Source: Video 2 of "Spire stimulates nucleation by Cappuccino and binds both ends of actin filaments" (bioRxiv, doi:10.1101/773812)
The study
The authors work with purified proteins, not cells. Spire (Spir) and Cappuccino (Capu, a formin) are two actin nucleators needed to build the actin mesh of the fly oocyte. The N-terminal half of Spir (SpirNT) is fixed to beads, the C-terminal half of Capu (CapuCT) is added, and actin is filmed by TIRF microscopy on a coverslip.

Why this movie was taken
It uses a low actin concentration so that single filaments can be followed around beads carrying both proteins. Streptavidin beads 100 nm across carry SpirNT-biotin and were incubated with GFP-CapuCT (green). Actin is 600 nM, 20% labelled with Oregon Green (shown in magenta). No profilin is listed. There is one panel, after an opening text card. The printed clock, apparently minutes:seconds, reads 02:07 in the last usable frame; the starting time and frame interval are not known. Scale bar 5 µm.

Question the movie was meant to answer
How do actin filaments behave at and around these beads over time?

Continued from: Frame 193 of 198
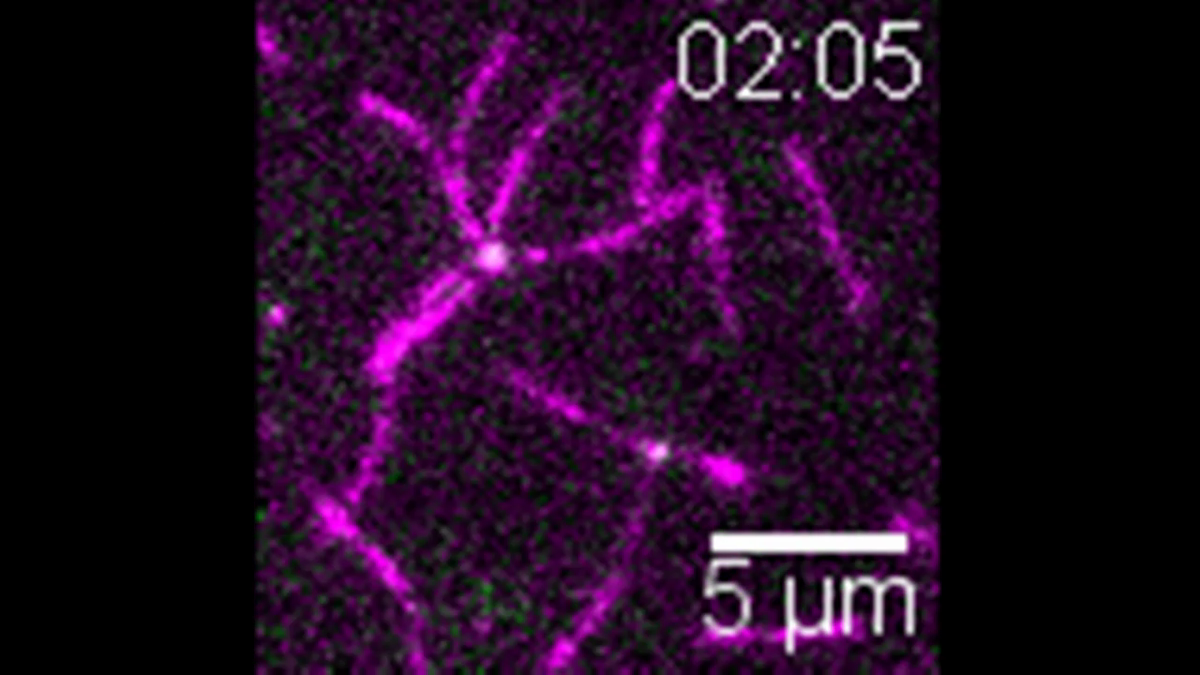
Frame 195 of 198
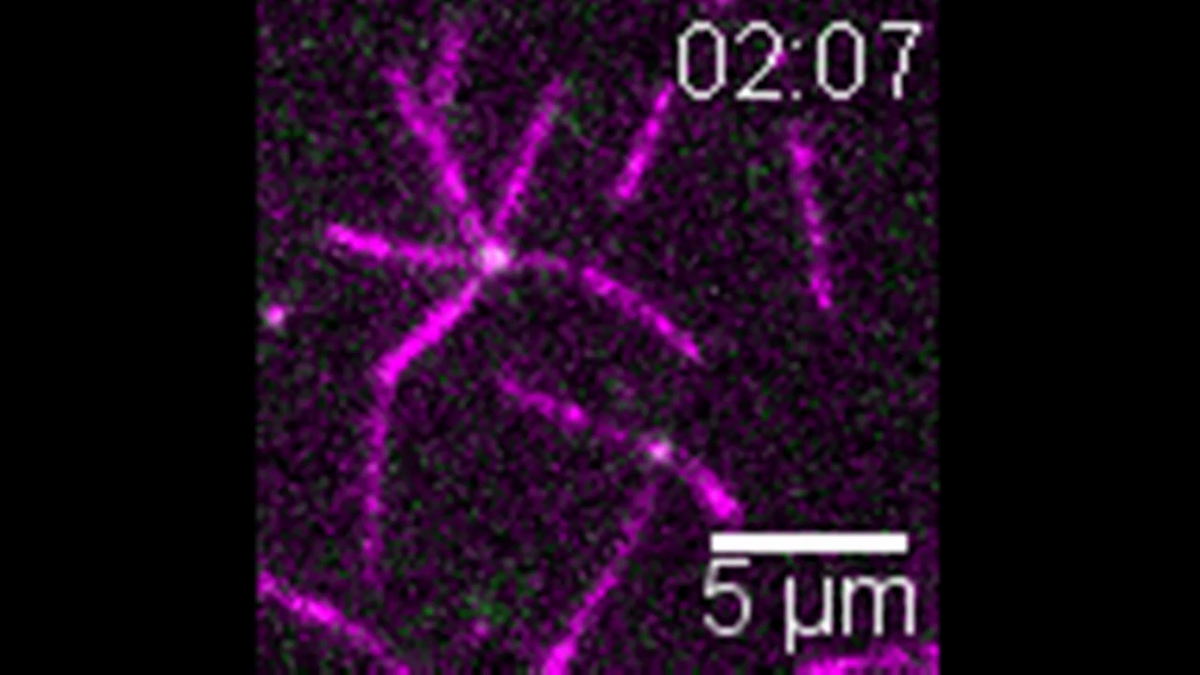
The upper bead still holds about six filaments, and the bundle seen at 02:05 was probably two of them lying together. The lower-left double strand is now one arm about 4 µm long, while a new left-hand arm of about the same length points out from CapuCT, as if one member swung away. A segment still meets the remaining arm's tip at a clear kink, a longer contact than most, so overlap is likeliest but annealing is not excluded. The right-hand arm sweeps down, leaving one free rod clear; the other is no longer distinct and may overlap the arm's brighter outer half.

The lower bead's three arms stay attached, the short right-hand one, now about 2.6 µm, pivoting about 30°.

The upper bead's right-hand arm has grown from about 1.4 µm at 00:29 to 6 µm, a steady 44 nm per second. Its bright and dim stretches have kept their distances from the hub since about 01:10 while new length appeared beyond them. The bead therefore holds this filament through sustained elongation at the outer tip, which must be the barbed end if ordinary growth rules apply, leaving the pointed end or nearby side at the hub.

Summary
SpirNT on each bead anchors GFP-CapuCT, and the bead becomes a hub that holds several actin filaments at or near one end. Filaments about 1 to 2 µm long were already attached when imaging began, so their nucleation was not seen. They lengthened at about 40 to 45 nm per second while swinging through large angles, probably driven by thermal motion. Bright and dim label marks on a growing arm stayed at fixed distances from the hub, so subunits joined at the outer tip. The upper bead showed about six arms by 01:27 and again near 02:05 to 02:07. The lower bead usually showed three; its longest, about 4.5 µm, came away between 01:32 and 01:35 and drifted off, while short new arms appeared on the same side. Elsewhere arms bent, bundled, fanned apart and faded, and several returned at similar length, which favours tilt out of the TIRF layer. Free filaments touched the arms, but nearly all these contacts came apart, so apparent branches and joins were probably overlaps. CapuCT stayed at both hubs, its signal falling by roughly 30% through bleaching or loss.

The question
The movie answers most of it. Beads keep filaments at the hub through growth and pivoting for most of two minutes (frames 43, 95, 147, 169, 181 and 195), and the upper bead's right-hand arm can be followed from 00:29 to the end. Retention is long but not permanent: one release is probable at the lower bead (frames 151 to 163). The stationary marks, clearest on that right-hand arm and weaker on the lower bead's downward arm, show growth away from the bead. Because only barbed ends grow well at 600 nM, barbed ends probably face outward and pointed ends or nearby sides are held. No CapuCT was detected at those tips, although a single dimer could be missed. The movie does not show whether the first filaments were nucleated on the bead or captured. It contains no single-protein bead, but in a companion movie without profilin or CapuCT, a bead carrying SpirNT alone also holds one filament end for over a minute and a half while the far tip grows. Spir therefore probably suffices for holding.

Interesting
1. The upper bead's right-hand arm grew at a steady 44 nm per second, about three times the 15 expected; other single-filament work gives about 9 subunits (24 nm) per second even at 1 µM actin [PMC4375888]. CapuCT is an unlikely cause, since another fly formin, Fhod, slows growth without profilin [PMC10797183] and the SpirNT-only companion filament grew at roughly 55 nm per second at the same actin concentration. A clock, concentration or buffer effect is likelier. I am confident of the measured rate, not its cause. Timing free filaments against a known frame interval would test it.

2. The lower bead lost one long filament and gained short ones, which grew from about 1.4 to 2.6 µm between 01:32 and 02:07. A hub may release filaments and then start or capture more. Confidence is moderate for the release, because length and dimness match the drifting rod, and lower for new nucleation, since older short filaments could have been hidden. Imaging from the moment of mixing at a faster frame rate would test it.

3. A bright spot at the left edge hardly moves throughout. It carries clear GFP signal, well above that of equally bright actin but far below the two hubs, so it is probably a third bead with less CapuCT and little actin, implying variable bead activity. A stuck aggregate containing CapuCT remains possible. A separate bead label, with CapuCT counted per bead, would decide.

